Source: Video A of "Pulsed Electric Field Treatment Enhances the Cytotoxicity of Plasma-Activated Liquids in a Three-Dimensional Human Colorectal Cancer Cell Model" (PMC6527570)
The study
The authors grow spheroids of human colorectal cancer cells (HCT 116 expressing GFP) and test how they respond to phosphate-buffered saline previously exposed to a cold plasma jet (plasma-activated PBS), to electric pulses (eight 100 µs pulses at 1 Hz, 600 V/cm), or to both together.

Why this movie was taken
It is one of four time-lapse videos (A to D) that follow spheroids after treatment. The caption does not name the condition. From the file order it is probably the control, a spheroid kept 4 h in plain PBS without pulses and then returned to culture medium, but this is not certain. One spheroid is shown in a single panel, with bright field in grey and GFP in green; the authors use GFP as a sign of viable cells. Imaging was by wide-field live-cell microscopy (IncuCyte, 10x). The printed clock runs from 1 to 166 hours, about one frame per hour; its zero point is not stated. Scale bar 200 µm.

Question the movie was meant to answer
How do the size, shape and GFP signal of the spheroid behave over about a week after this condition?

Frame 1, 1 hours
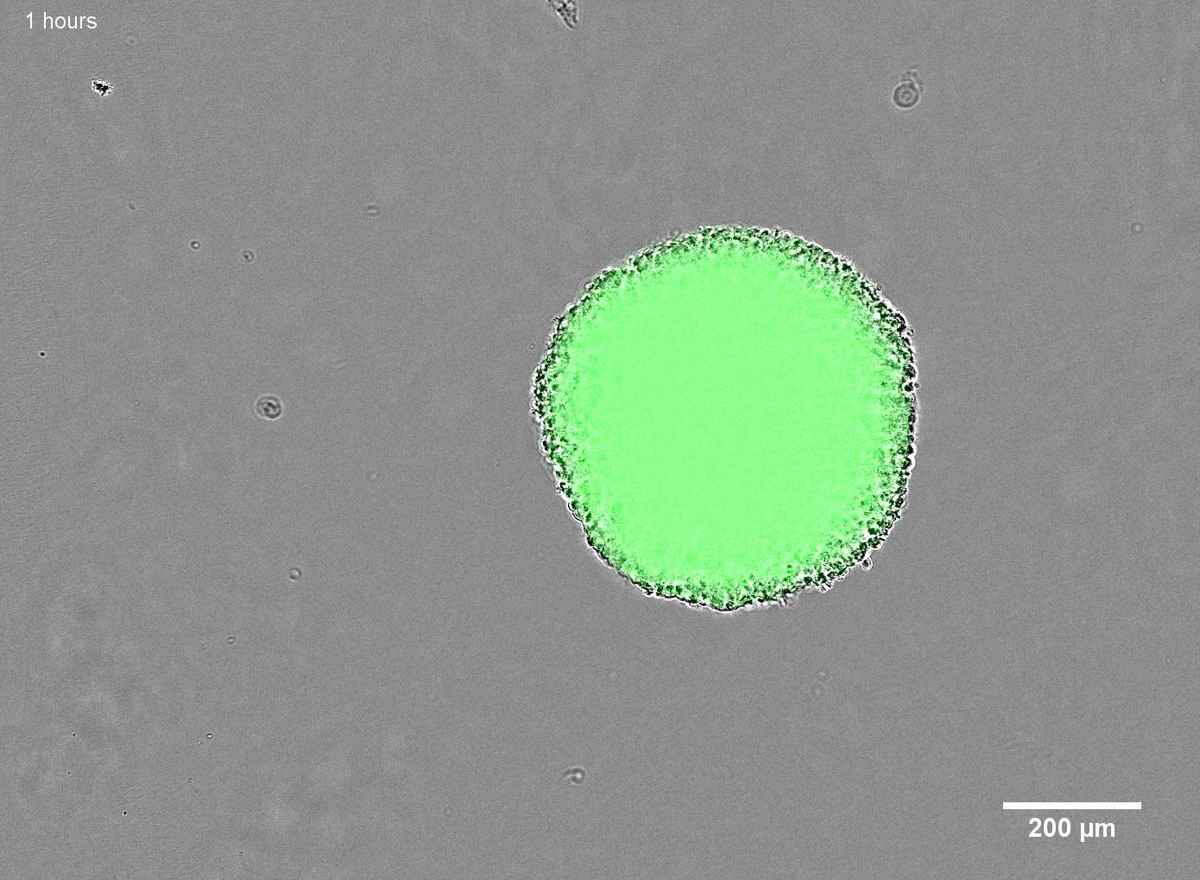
The HCT 116 cells have joined into one compact, nearly round spheroid about 550 µm across, a small model of an avascular tumour. In such spheroids, E-cadherin junctions hold the carcinoma cells together, while oxygen and nutrients enter only by diffusion from the medium. Outer cells therefore tend to proliferate, deeper cells become quiescent, and at around this size the centre is often hypoxic or already dying. Growth reflects the balance between division at the rim and death or shedding.

The experiment asks how that balance holds after treatment. Plasma-activated PBS delivers oxidants such as hydrogen peroxide and nitrite, and electric pulses permeabilise membranes; this spheroid probably received neither, only a stay in plain PBS, which would test how it recovers from hours without nutrients.

At 1 h the spheroid looks intact: its edge is continuous, with rounded cells bulging slightly from the surface, only one or two loosely attached, and few isolated cells or debris nearby. GFP is strong throughout, so many cells still retain the protein. The weaker rim need not mean dying cells, since light there passes through fewer cell layers, and the saturated wide-field signal over the middle cannot reveal whether a necrotic core exists.

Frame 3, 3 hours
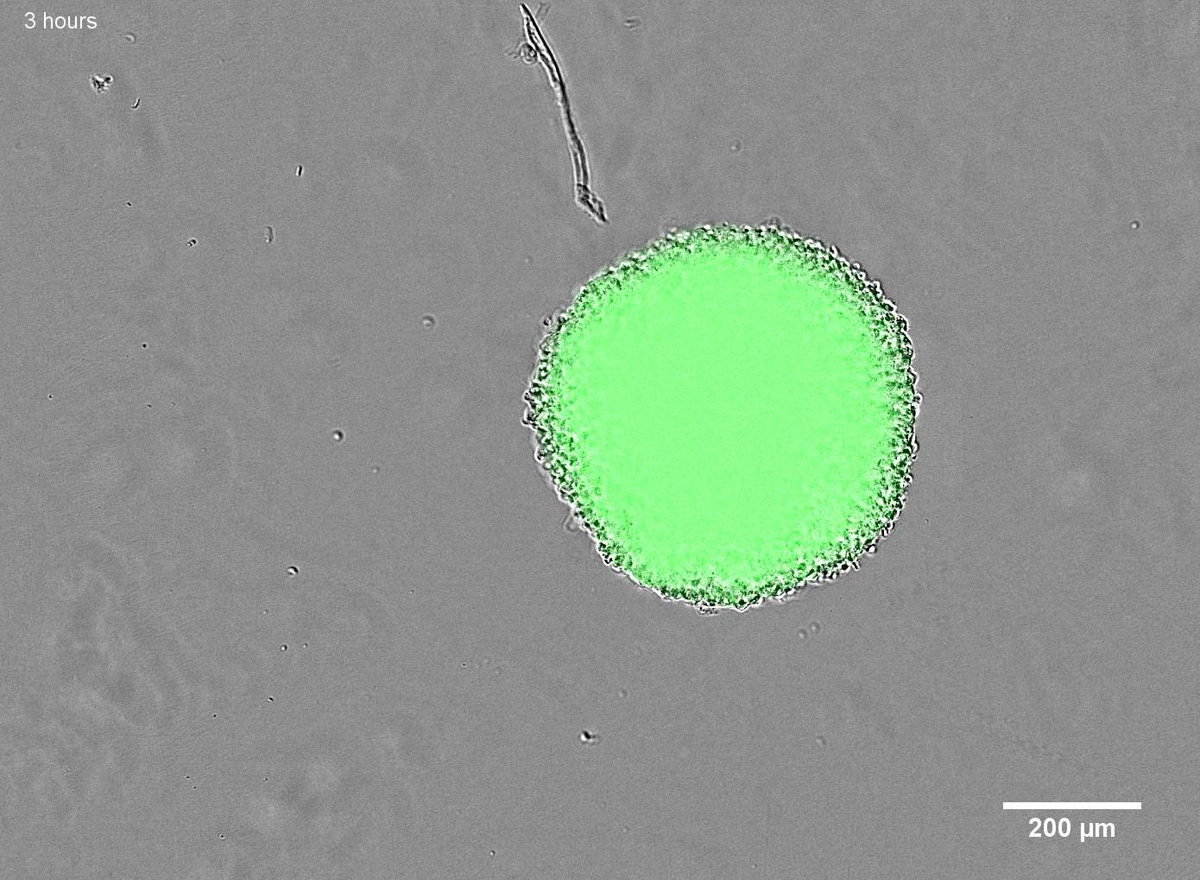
The spheroid holds together with almost no net change, while its outermost cells seem to loosen slightly. Over these two hours the surface cells stand out more individually and the weakly fluorescent rim widens a little, mainly along one flank, where the outline extends by roughly 10 µm. That is too little and too uneven to call growth, and HCT 116 cells typically need most of a day to divide.

Rim cells may be rounding up as their E-cadherin contacts weaken. If the PBS lacked calcium, which cadherins need to bind, some loosening could be left over from that exposure; stress or early death at the surface would look similar, and a small focus shift could exaggerate it.

No clear burst of shedding follows, and GFP stays strong, so widespread loss of membrane integrity is unlikely so far, though saturation could hide a modest decline. The long filament nearby lacks GFP and drifts in from outside, so it is debris, not an outgrowth.

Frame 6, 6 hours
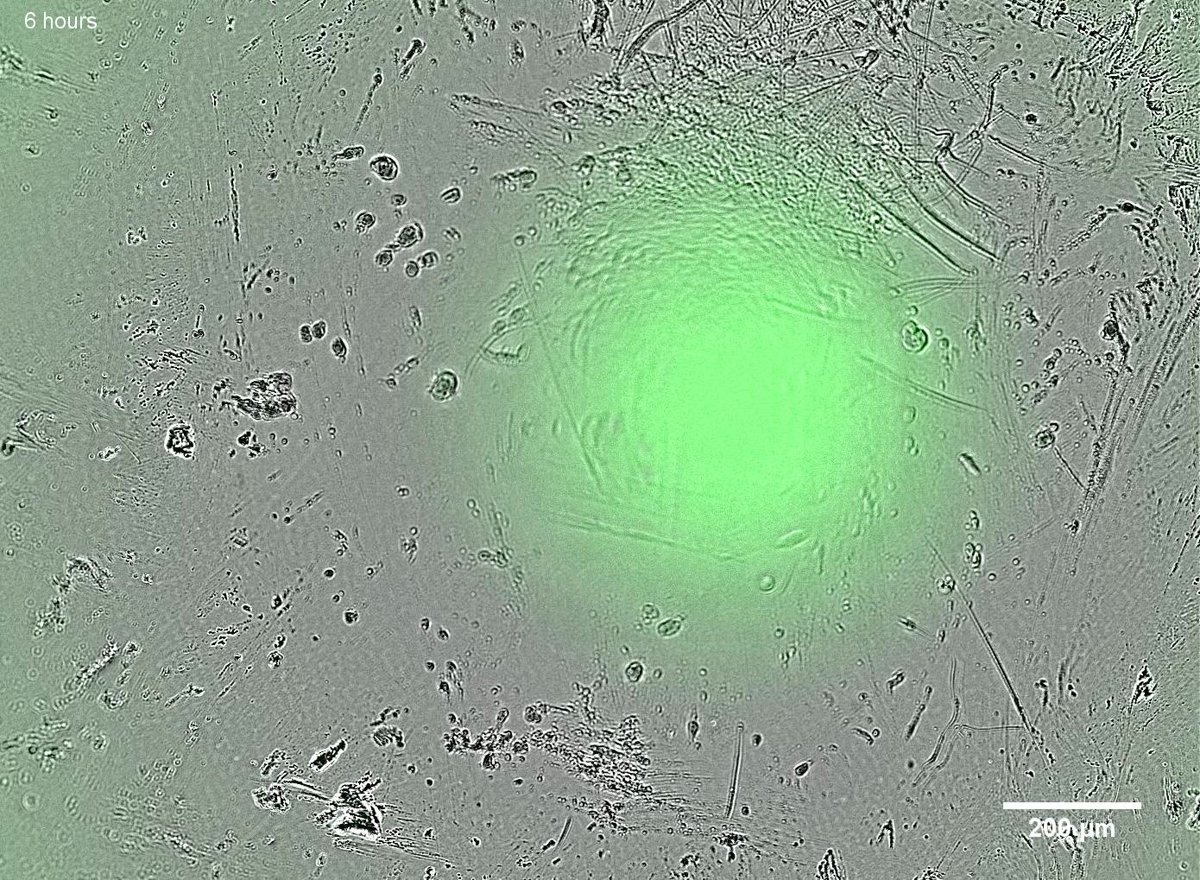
The spheroid has probably just left PBS for culture medium. Between 4 and 5 h the filament and loose debris vanish, different particles appear and background fluorescence rises, as medium containing riboflavin and serum would cause. If so, the cells at 1 to 4 h were still in PBS, so the loosening I treated as a leftover fell within the exposure itself.

At 5 h the cells remain one coherent mass, about 4% wider than at 4 h, with a broader rim of distinct, weakly fluorescent cells. Division cannot add that in an hour; handling may have loosened, flattened or turned the spheroid. Restored glucose and calcium should let cells rebuild ATP and cadherin contacts, but that is not visible yet.

At 6 h, focus has jumped to another surface carrying scratches, fibres and rounded bodies. The GFP halo shows the spheroid is still there, but gives no evidence of collapse or GFP leakage, and the rounded bodies cannot be counted as newly shed cells.

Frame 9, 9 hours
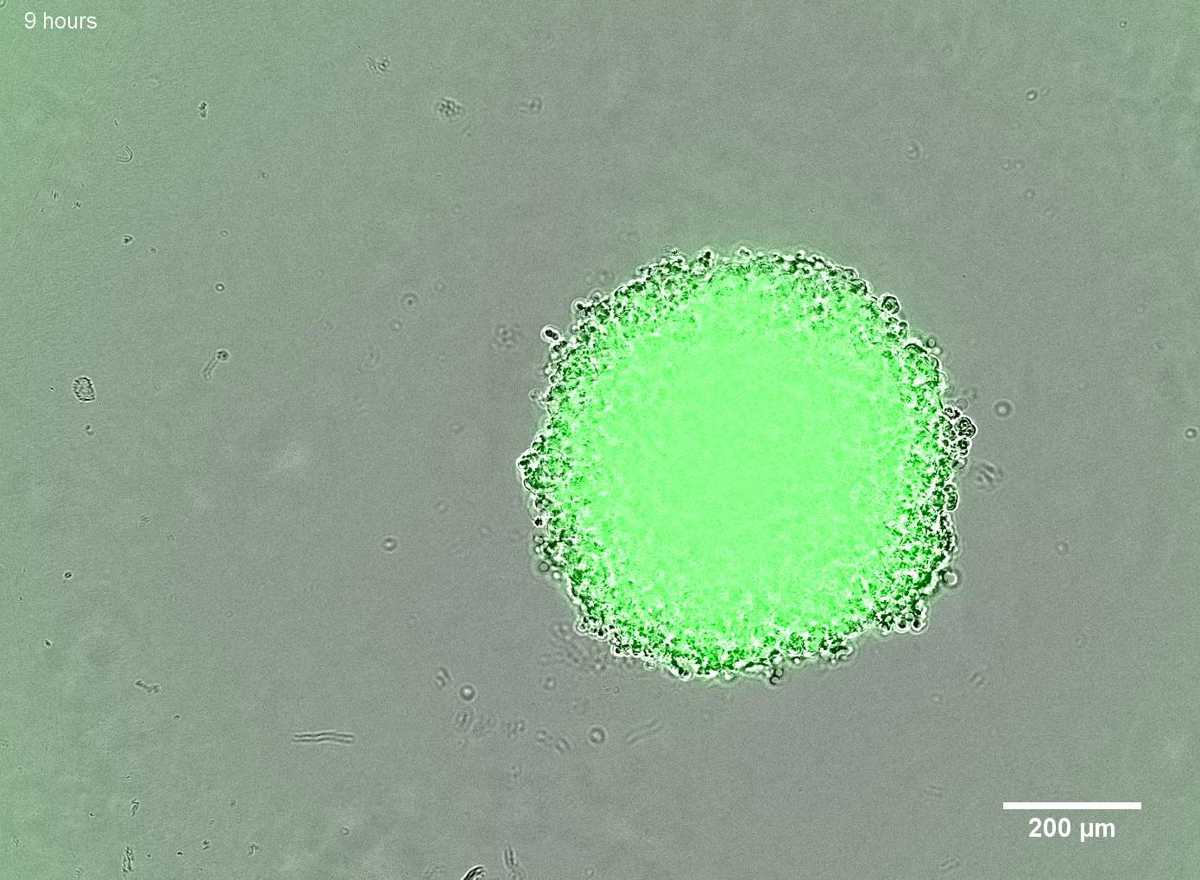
The spheroid dilates as its outer cells come apart, then begins to draw in again. When focus returns at 7 h, the body is roughly 650–670 µm across and its GFP-filled part about 9% wider than at 5 h, with a broader rim. Division cannot supply that in two hours; looser packing, cell swelling or flattening could. It stays this wide at 8 h and has narrowed to about 610–625 µm by 9 h.

Between 7 and 9 h the fairly even surface becomes ragged, as rounded cells and small clusters project further with gaps between them. Several clusters can be followed on the same flanks throughout, so rotation alone is unlikely to explain this. Most stay attached, and there is little clear shedding.

The same group's published protocol uses PBS without calcium, then two rinses before medium (PMC7140060). If that was done here, contacts weakened in PBS may have been pulled apart by the rinsing and rebuilt only slowly. Delayed stress or early death in the rim could add to it, and without a death marker live rounded cells cannot be excluded. The companion Video B dilates in the same way at the same hours, so a step shared by both is a likely cause.

GFP remains strong inside, whereas in Videos C and D it fades from the outer cells within a few hours of the change. Widespread leakage is therefore unlikely here, though saturation still hides the core. The body also shifts as a unit, so it is probably not firmly attached to the well.

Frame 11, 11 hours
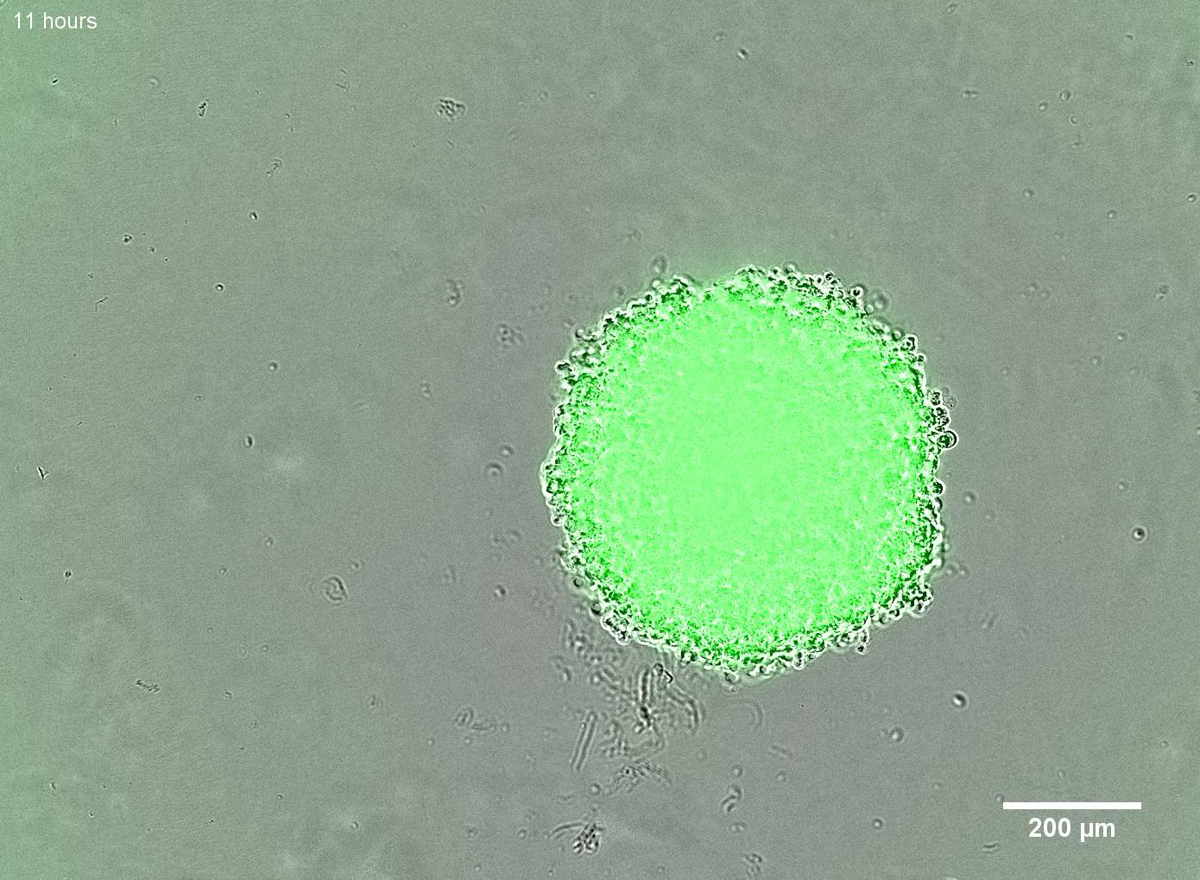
The spheroid is now probably compacting, and the loosening of its rim has stopped or begun to reverse. From 9 to 11 h the body narrows stepwise from about 610–625 µm to roughly 565–580 µm. Many projecting clusters become shorter, and the weakly fluorescent rim thins, so strong GFP lies closer to the edge. Because the decline has continued since 7 h, the tilting I offered earlier is a less likely explanation, though rounding up in height cannot be excluded in this view from one side.

If medium restored calcium and glucose, cells could be rebuilding E-cadherin contacts and pulling together by actomyosin contraction, which compacts spheroids in other work. Losing rim cells would also shrink the outline. A few clusters do thin out, but no matching crowd of shed cells appears; the gathering fibres lack GFP and are debris. GFP remains strong, so widespread leakage is still unlikely, and there is no sign of net growth.

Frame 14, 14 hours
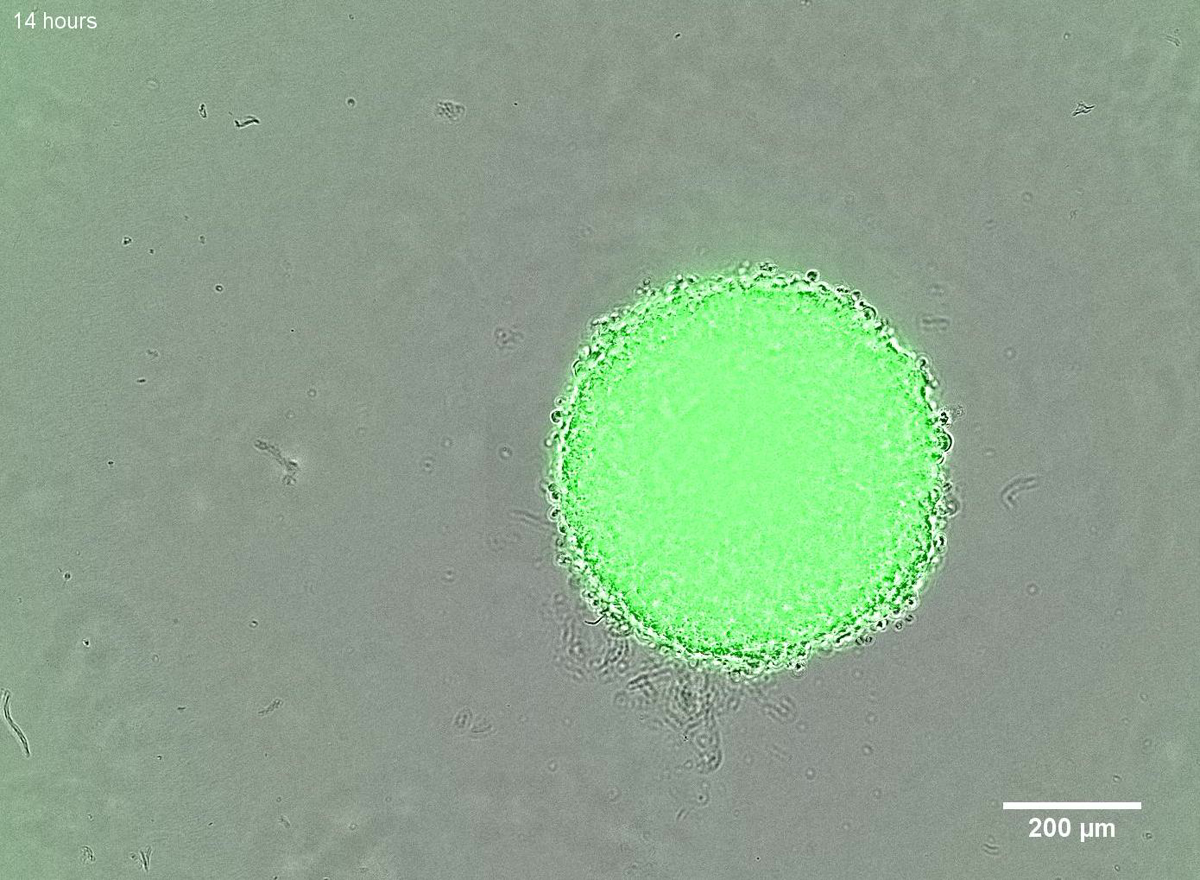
The spheroid has stopped narrowing and is now smoothing its surface, so the outer cells are probably being drawn back into a cohesive layer. Its body stays about 565–600 µm across from 11 to 14 h, but the slightly angular, knobbly outline becomes nearly circular, mostly by 13 h. The projecting clusters flatten into a thinner, more even rim.

Cell aggregates behave somewhat like viscous droplets: restored cadherin adhesion and actomyosin tension at the surface favour rounding and pull protruding cells inward. That fits recovery better than progressive death of the rim. Detachment of the loosest cells could also smooth the edge, yet no comparable number of free cells appears, and one large rounded cell with its neighbours stays attached to the same flank throughout.

Strong GFP now reaches closer to the edge, consistent with rim cells packing more tightly, although slightly different focus or rising GFP could contribute. There is still no net growth, and saturation leaves the core's state unknown.

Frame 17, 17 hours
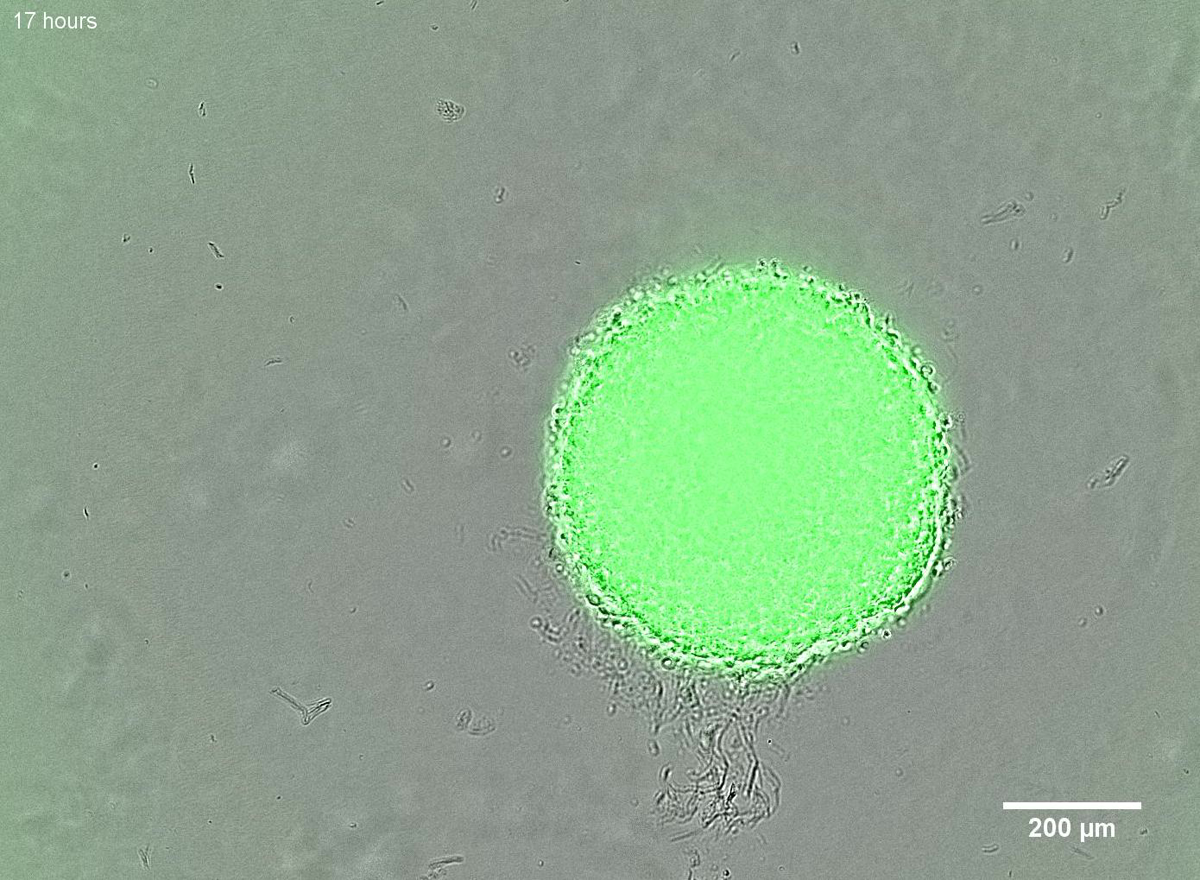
The outer cells are consolidating into a continuous surface, and the spheroid may be starting to grow. Between 14 and 17 h separate knobs become less distinct and a smooth contour develops along the lower flank, as expected if neighbouring cells spread against one another and tighten their junctions. The large rounded cell I used as a landmark is no longer distinct by 16 h, leaving a granular clump near its place; it may have flattened into the rim, broken up or detached.

The body widens in small steps from about 580–590 to 590–610 µm. If it keeps its shape, that is roughly 6–8% more volume, an amount that resumed division could supply, but flattening or the slight focus change at 17 h could also produce it. Strong GFP reaches still closer to the edge, arguing against a dying rim.

The tuft beside the spheroid lacks GFP and rearranges hourly, fitting accumulating debris better than invading cells.

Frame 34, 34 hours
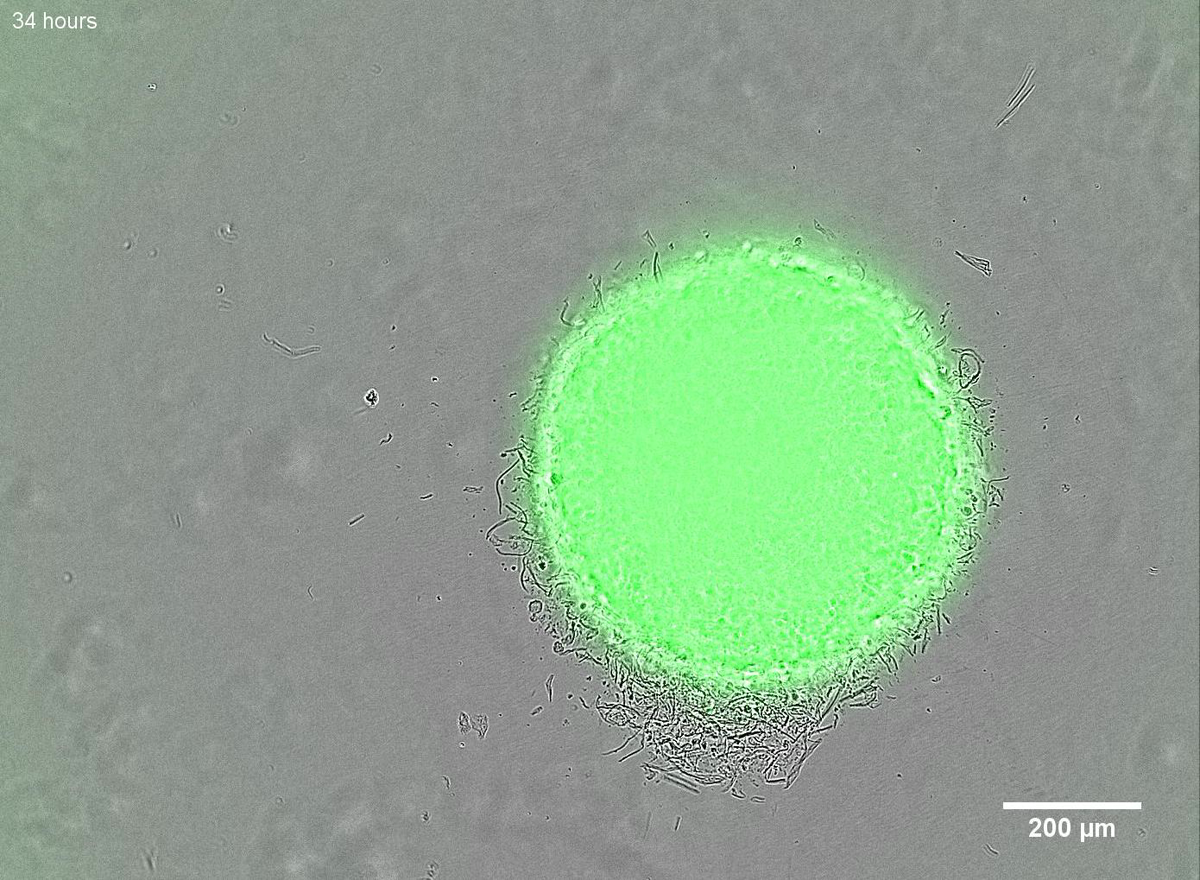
The spheroid is now growing, which supports the tentative start of growth I noted at 17 h. It has widened from about 590–610 to roughly 640–660 µm while staying nearly circular. At constant shape that is about 25–35% more volume, and most of the gain is already present by 29 h. HCT 116 cells typically double in under a day, so this suggests that only some of them, probably nearer the nutrient-supplied rim, are adding mass, or that death offsets part of the division. Focus now lies on the material around the spheroid, so blur may inflate the width a little, and flattening is not excluded.

The knobbly surface has given way to a fairly even rim with strong GFP almost to its edge, arguing that the outer cells recovered rather than died. A few rounded cells remain along it. The thickening mat of filaments lacks GFP and keeps rearranging, so it is probably debris settling against the spheroid, not invading cells. The saturated centre still reveals nothing about the core.

